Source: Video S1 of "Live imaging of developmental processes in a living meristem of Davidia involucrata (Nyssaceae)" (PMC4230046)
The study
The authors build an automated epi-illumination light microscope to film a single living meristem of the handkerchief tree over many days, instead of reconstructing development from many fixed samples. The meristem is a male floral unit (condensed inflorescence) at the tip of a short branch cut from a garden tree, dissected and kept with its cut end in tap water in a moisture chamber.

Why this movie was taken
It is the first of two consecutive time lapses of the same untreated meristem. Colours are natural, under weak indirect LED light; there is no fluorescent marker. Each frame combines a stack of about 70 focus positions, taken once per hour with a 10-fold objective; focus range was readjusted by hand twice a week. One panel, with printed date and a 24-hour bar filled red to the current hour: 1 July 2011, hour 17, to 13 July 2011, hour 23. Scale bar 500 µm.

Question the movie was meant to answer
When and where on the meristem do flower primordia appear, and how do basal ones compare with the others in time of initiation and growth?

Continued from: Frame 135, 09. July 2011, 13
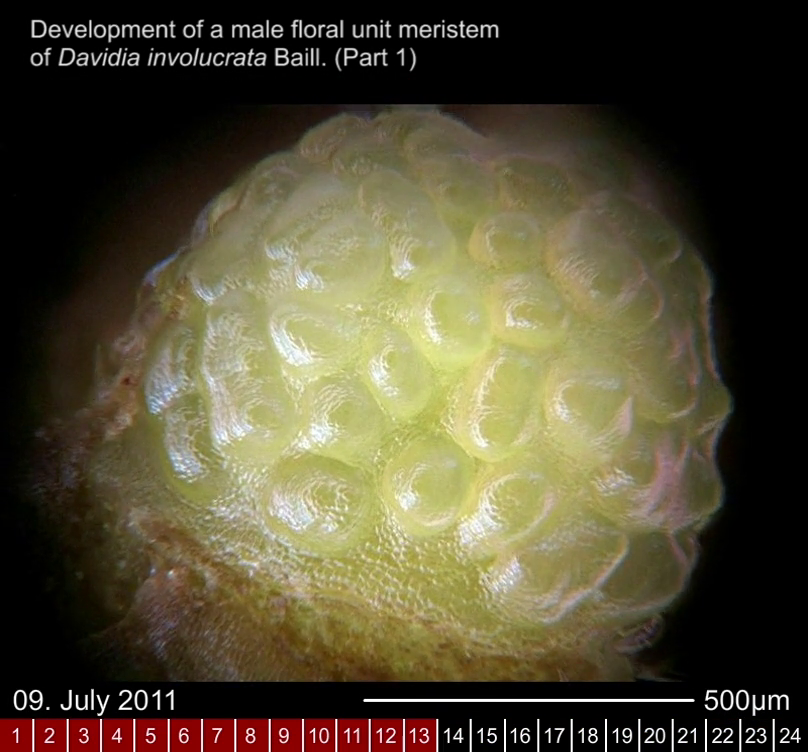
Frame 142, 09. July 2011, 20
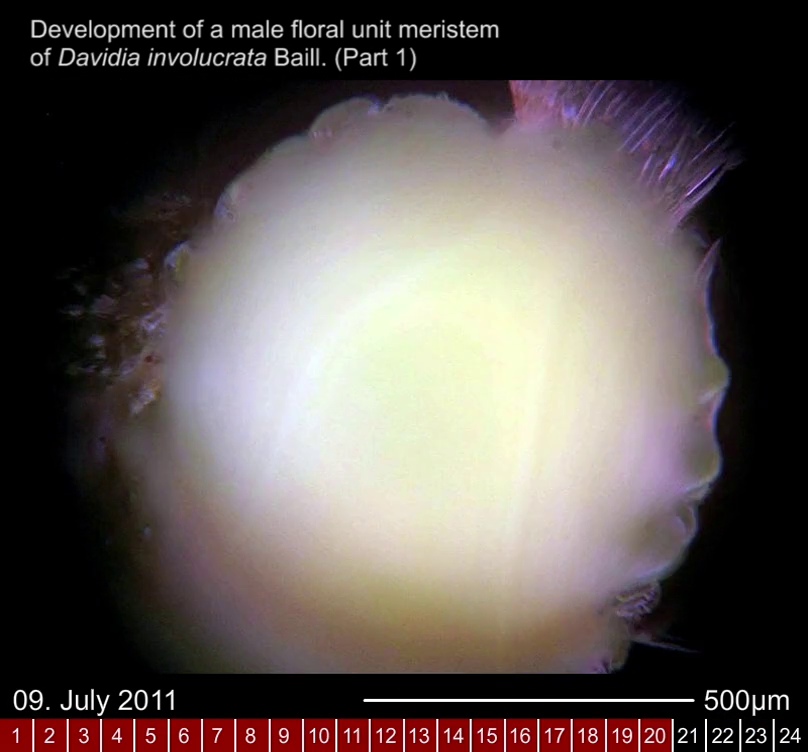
The floral unit shows no growth I can measure over these seven hours, because the focus range has slipped deep behind the buds facing us. They vanish all at once between hours 13 and 14 and stay hidden, and living buds could not merge into a smooth dome that fast, so this is lost focus rather than swelling, fusion or bleaching. Bud growth and the fate of the basal strip cannot be judged here.

Only the rim is informative. Along the profile the buds keep their order, spacing and projection, with the lowest still rounded, so at least these remain turgid and probably keep expanding too slowly to see. Behind the far upper flank, a dense fringe of stiff, tapering hairs comes into focus on neighbouring tissue, probably a bract or bud scale; it was almost certainly there already. In buds generally, such hairs help shield young organs from drying. The curled body below the lowest bud now shows finely ridged, folded walls, which favours a shrunken hair or piece of tissue over exudate.

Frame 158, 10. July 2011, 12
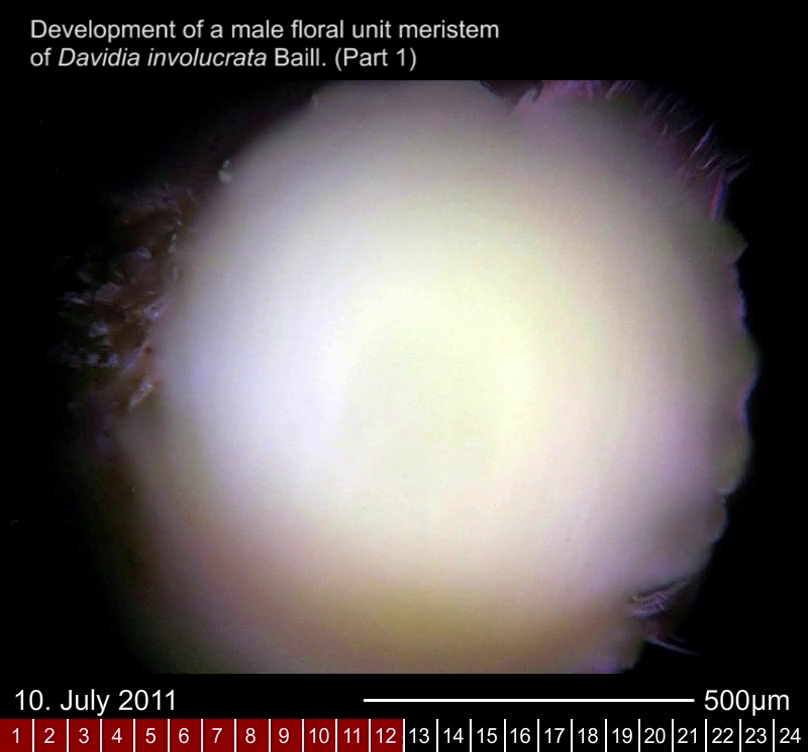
The floral unit is probably still expanding at nearly its earlier pace, and here part of that growth can be separated from a scale change. Over 16 hours its visible width rises gradually by about 5 to 6%, mostly on the profile side, while the opposite cut stump, the dense hair fringe and the hair below the lowest bud hardly move. The rim advances toward or over these markers by roughly 40 to 50 µm, although tilt or blur could add to that. Wall expansion, with some cell division, would explain this steady advance.

A lone stiff hair touching the upper rim slides about 60 µm toward the fringe as a bud corner emerges below it, so enlarging buds are probably pushing it aside. The folded body beneath the lowest bud is also partly covered.

Profile buds keep their order but look shallower; deepening defocus explains this better than regression. The facing buds and basal strip remain unreadable, so relative basal growth cannot be judged.

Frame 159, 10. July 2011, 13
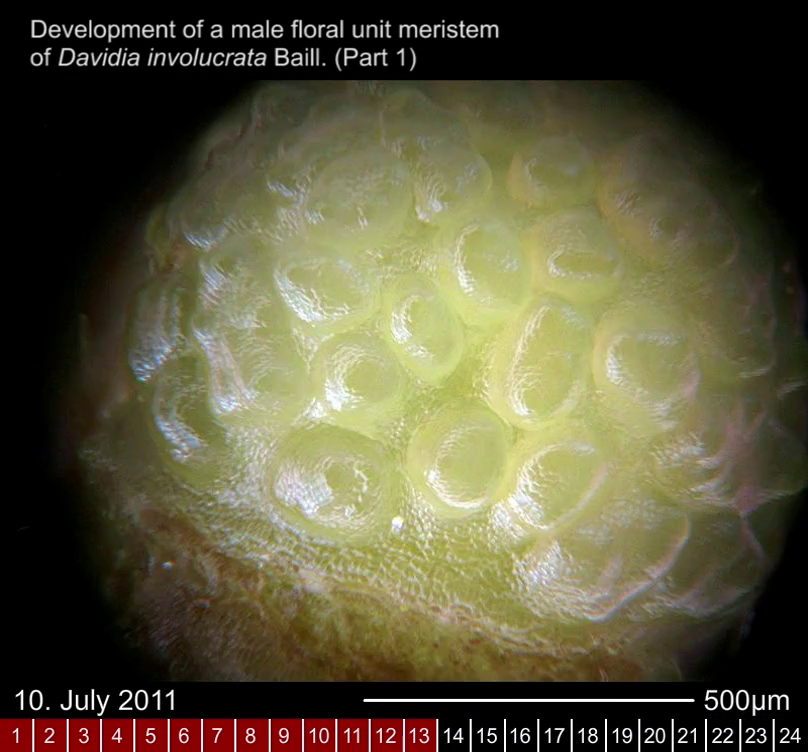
The floral unit has kept its separate, turgid buds, and those at the base are now among the largest. The buds facing us reappear all at once as focus is restored, so this is not an hour's growth. It confirms that they neither fused nor collapsed while hidden for almost a day, and that yesterday's smooth dome was lost focus.

The two lowest facing buds span roughly 150 to 175 µm, against about 110 to 120 µm for several nearer the middle, and the large basal bud beside them is wider still. On 8 and 9 July the two lowest facing buds and the middle buds spread at nearly the same rate, so their larger size probably reflects wider territories marked out at the start rather than faster growth since; viewing angle also affects these widths. Small-celled valleys separate the buds, consistent with restrained boundary growth.

Several buds look broad-topped, perhaps before organs form, but the ringed glare could mimic this and no stamens are recognisable. In the basal strip, which still bears no new row, a bright dot of about 25 µm stands between the two lowest buds. Pale lines across the far-side buds may come from combining focus planes, so I would not read them as organ boundaries.

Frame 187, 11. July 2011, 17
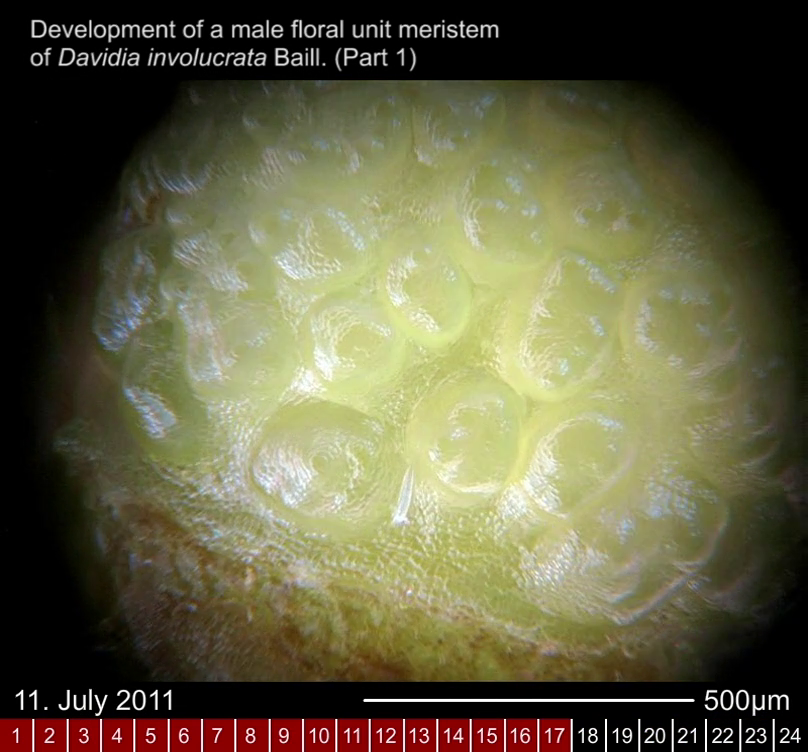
The floral unit is enlarging its existing buds at a similar pace from base to middle. Over 28 hours the surfaces of the two lowest facing buds spread by roughly 13 to 16% and several higher ones by 9 to 15%, gradually through night and day. These late-starting basal flowers are therefore keeping pace, not pulling ahead. The large angular basal bud spreads by about 18%, again the most, although its position near the edge of the view could exaggerate this.

Beneath the lowest buds, the smooth tissue deepens by only about 10 µm. These cells are probably expanding too, but more slowly and without founding another row.

In that strip, between the two buds, an epidermal outgrowth lengthens from a bright dot of about 25 µm to a tapering hair of about 90 µm, its base staying put. That is roughly 2 µm per hour, a little slower than the stump hair, and probably polarised growth of one cell. So strip cells can differentiate even while forming no flowers. Speckled crests appear with the late lighting change, so they are not evidence of stamens.

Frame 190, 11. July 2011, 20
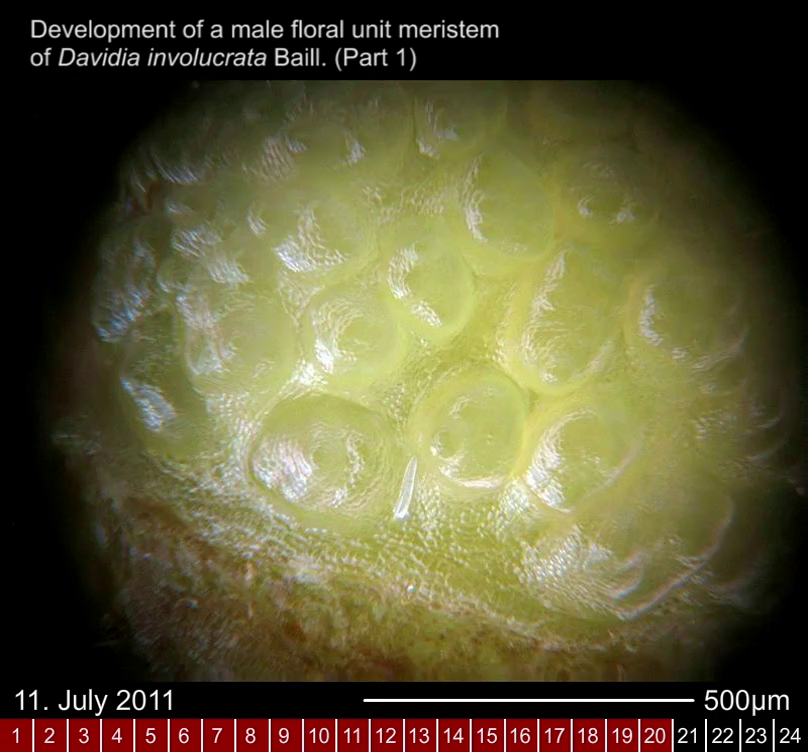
The floral unit shows no clear bud growth over these three hours. Facing buds keep their neighbours, furrows and widths to within a few micrometres, and the basal strip founds no new row, as expected if walls yield and cells divide only slowly in established buds.

The hair between the two lowest buds may be the one structure still visibly growing. Its base stays put while its tip reaches roughly 5 to 10 µm farther along the furrow, near the limit of measurement but consistent with its earlier 2 µm per hour. Sustained one-cell elongation would outpace the absolute widening of a bud over so short a time.

The speckles on the crests vanish, return and vanish again from hour to hour, confirming that they are glare on epidermal cells rather than organs. Without them, the large basal bud still looks broad and smooth, with no recognisable stamens. The deeper yellow-green tone comes with the lighting change, so it does not show chlorophyll gain.

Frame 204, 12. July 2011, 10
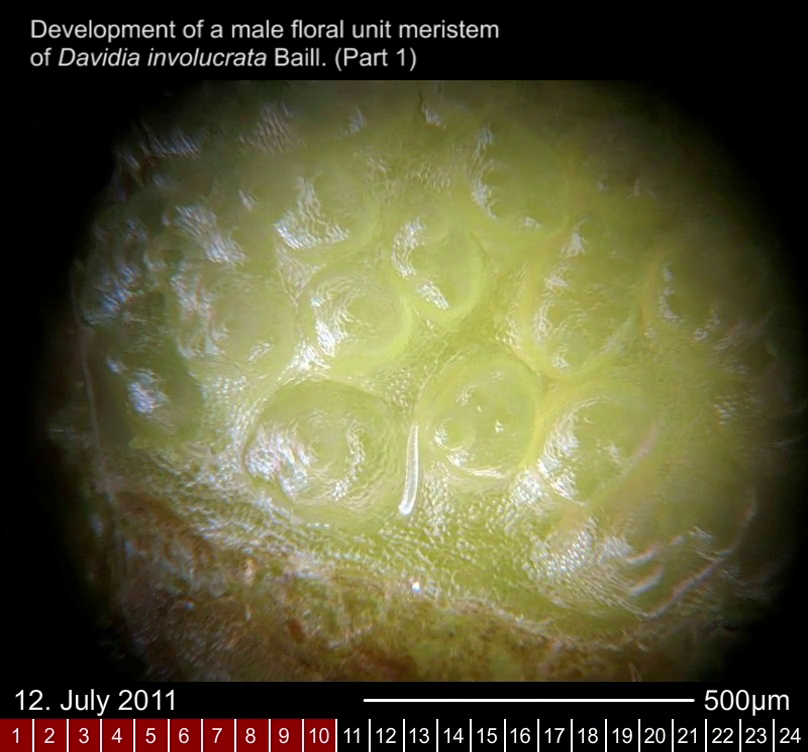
The floral unit keeps widening its buds while the hair between the two lowest ones grows much faster. Over these 14 hours those two buds spread by about 5 to 7%, similar to several buds above, so basal flowers keep pace without pulling ahead. The strip below deepens by only a few micrometres, near the limit of measurement, and founds no new row.

The hair lengthens steadily from about 95 to 140 µm, confirming growth that was marginal yesterday. At about 3 µm per hour it may be accelerating, probably through continued polarised expansion of one cell.

The ring of light on the lower middle bud breaks into several small spots that hold the same places for half a day, unlike the glare that flickered with the lighting. Its crest is therefore probably becoming uneven, perhaps before stamens form, but I see no distinct bumps. A faint thread extends along the shaded flank from about hour 3, roughly 30 µm per hour, about ten times faster than the hair; it is probably a fungal hypha, though a fibre entering focus is possible. Blurred buds on the far side reflect lost focus.

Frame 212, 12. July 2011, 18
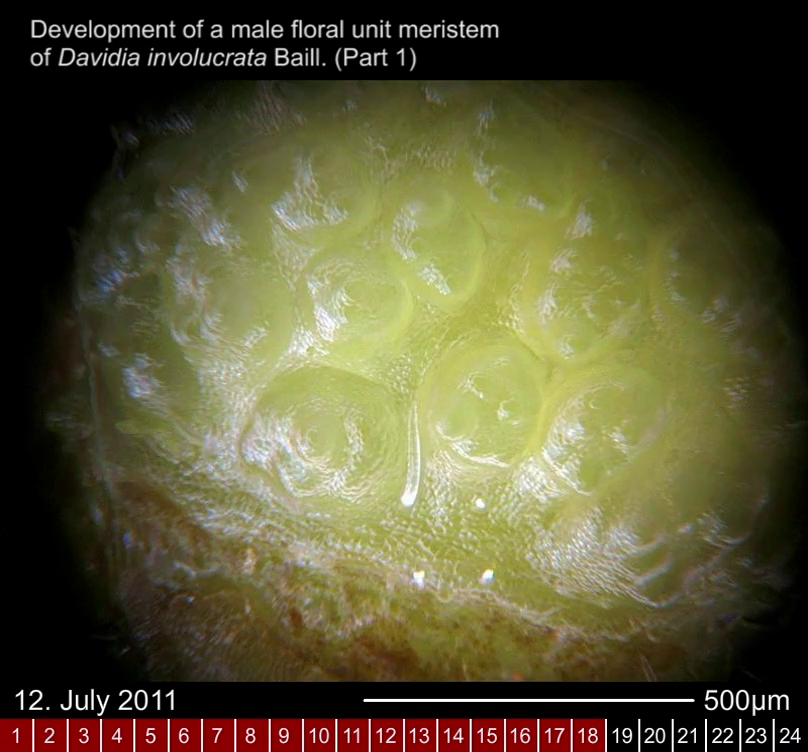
Some flower buds are probably beginning to form stamens, while the strip beneath them starts more hairs. On the lower middle bud and its neighbour toward the large basal bud, the crest highlights have separated into several spots that keep their places, as low bumps would make, and a bud higher up shows a small rounded swelling. Glare can mimic part of this, so stamen initiation is probable rather than shown.

From about hour 14 a bright point about 15 µm across appears below the lower middle bud and another at the stump rim. Both brighten and enlarge slightly through hour 18, and an older point on that rim also grows. The long hair began as a similar dot, so these are probably epidermal cells beginning to bulge, though small droplets would look alike.

The long hair gains only about 10 to 20 µm in eight hours, to roughly 150 µm, so the acceleration I suggested this morning now looks doubtful; its cell may be nearing the end of expansion. The two lowest buds spread by about 2%, like those above. Buds and stump shift together, so the strip deepens little, if at all.

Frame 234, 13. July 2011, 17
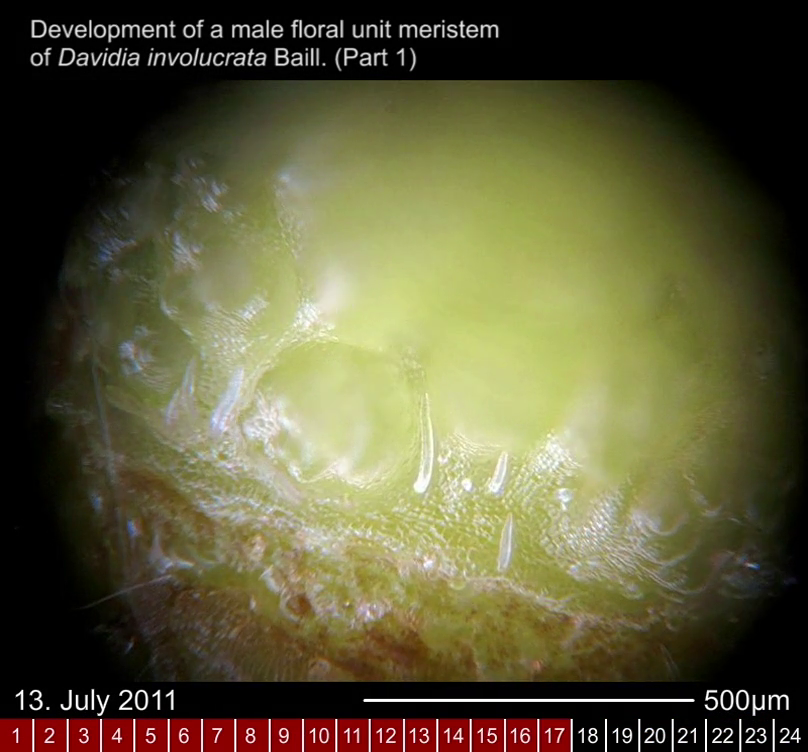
The epidermis of the strip that founded no flowers is now making hairs. Below the lower middle bud, a bright point lengthens from about 15 to 60 µm. One on the stump rim reaches about 85 µm, roughly 3 µm per hour, probably by polarised expansion of single cells. Taper and steady elongation rule out droplets for these two. Its neighbour on the rim stays a dot, so some points may still be exudate or arrested cells. New points appear in the strip, and two pale spikes lengthen through the day on the outer side of the lowest facing bud nearer the greener base, probably hairs too. The long hair stays near 155 µm, supporting the end of its expansion.

The facing buds blur gradually, crests before valleys, until most are hidden. Unlike the abrupt loss on 9 July, this could reflect growth toward the lens beyond the focus range, though drift is possible. The first patches to blur, late on 12 July, are rounded lobes roughly 40 to 65 µm across on the crests, which supports small organs, probably stamens, rising there. Relative bud growth can no longer be judged.

On the cut stump, white branched tufts spread and a second thin thread extends, which strengthens the case for a fungus on the wounded tissue.

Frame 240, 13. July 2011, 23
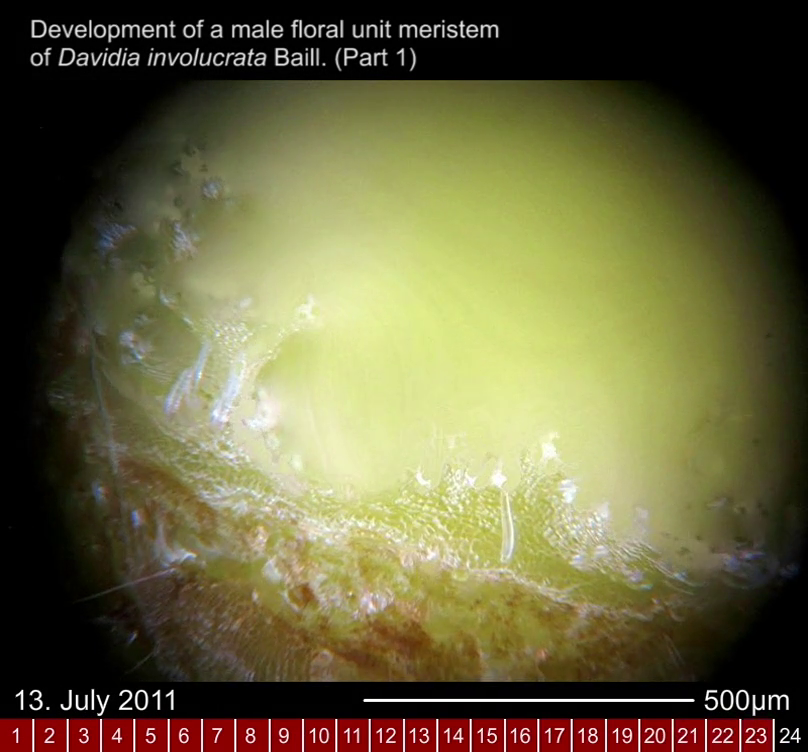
The floral unit shows no bud growth I can judge in these last six hours, because the facing buds, much of the large basal bud and the long hair drop out of focus. Most of this happens in one step between hours 17 and 18, then little changes. For this step, that favours a shifted focus range over the growth toward the lens I suggested earlier. The younger strip hair shrinks to a bright spot at its base for the same reason, not by collapse, and dark flecks along the far flank arise at the blur's edge, so I would not read them as dying cells.

The stump-rim hair reads about 105 µm instead of 85, but most of that gain coincides with the step, so continued one-cell elongation is only probable. The spikes beside the lowest facing bud nearer the greener base persist, supporting real hairs.

The movie therefore ends with flowers established by broad subdivision that ran toward the base, late basal ones having kept pace, and stamen initiation probable but not shown.

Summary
The floral unit subdivides a smooth meristem into many flower buds, then enlarges them at a steady pace. In other plants, auxin maxima speed growth at such sites while boundary cells stay restrained; neither auxin nor cell division was seen here. On 1 July the dome is smooth. By the evening of 3 July, after two unrecorded days, one flank is scalloped and faint mounds already undulate across the middle of the face. On 4 July they stand about 80 to 100 µm apart, and lower mounds join them. Overnight to 5 July a later bulge forms lower on the profile; by 6 July it projects about as far as the bud above. From 5 to 12 July, whenever the buds are in focus, the face widens by about 10% a day, equally by day and night, while the cut stump is displaced but enlarges far less. By 10 July the two lowest facing buds span roughly 150 to 175 µm. The strip below forms no flowers but grows tapering hairs from 10 to 13 July. On 12 July crest highlights split into fixed spots, probably the first stamens, before the buds go out of focus. In the authors' second movie of this meristem, stamens stand on the flowers by 16 July.

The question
The movie answers this partly. Primordia arise between 1 and 5 July, nearly together over the upper and middle dome and then toward the base. This agrees with published descriptions of Davidia heads, almost simultaneous but basipetal (PMC7204434). The exact start is lost in the gap before 3 July. The clearest late site is the low profile bulge, more than a day behind its neighbours; it catches up in projection by 6 July. From 8 to 12 July the two lowest facing buds spread at about the same relative rate as middle ones, so their larger size probably reflects larger starting territories. One large basal bud spreads about a quarter faster than the others, though its position near the edge may exaggerate this. The strongest frames are those of 3 to 6, 8, 10 and 11 July. Faint first relief, tilt, the hidden far side, lost focus and a single meristem limit the conclusion.

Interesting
The basal strip makes hairs instead of flowers. One lengthens at about 2 to 3 µm per hour, then stalls near 155 µm, and others follow. The strip may have lost floral competence or may belong to the stalk. I am confident about the hairs, but not about the cause or whether wounding induces them. Auxin and meristem-gene reporters would be hard in this tree, so in situ hybridisation, local auxin application and less dissected controls are better tests.

Neighbouring buds differ greatly in size and shape on 8 July, yet most then spread at similar relative rates. Size may follow the territory marked out at the start more than age. I am moderately sure of the variation, less of the cause. Tracking cells in three dimensions, or ablating one bud to see whether neighbours expand, would test this.

A conical nub swells into a clear sphere, from about 40 to 120 µm in three days, wrinkles within about four hours on 7 July and shrinks to a stub the next morning. A second rounded body below the profile buds also becomes wrinkled. They may be swollen hair or wound cells losing turgor; I am unsure. Staining for walls, nuclei and viability would separate a cell from exudate. Threads and branched tufts that appear on the cut side on 12 and 13 July are probably fungal, a caution for such long imaging of wounded tissue.

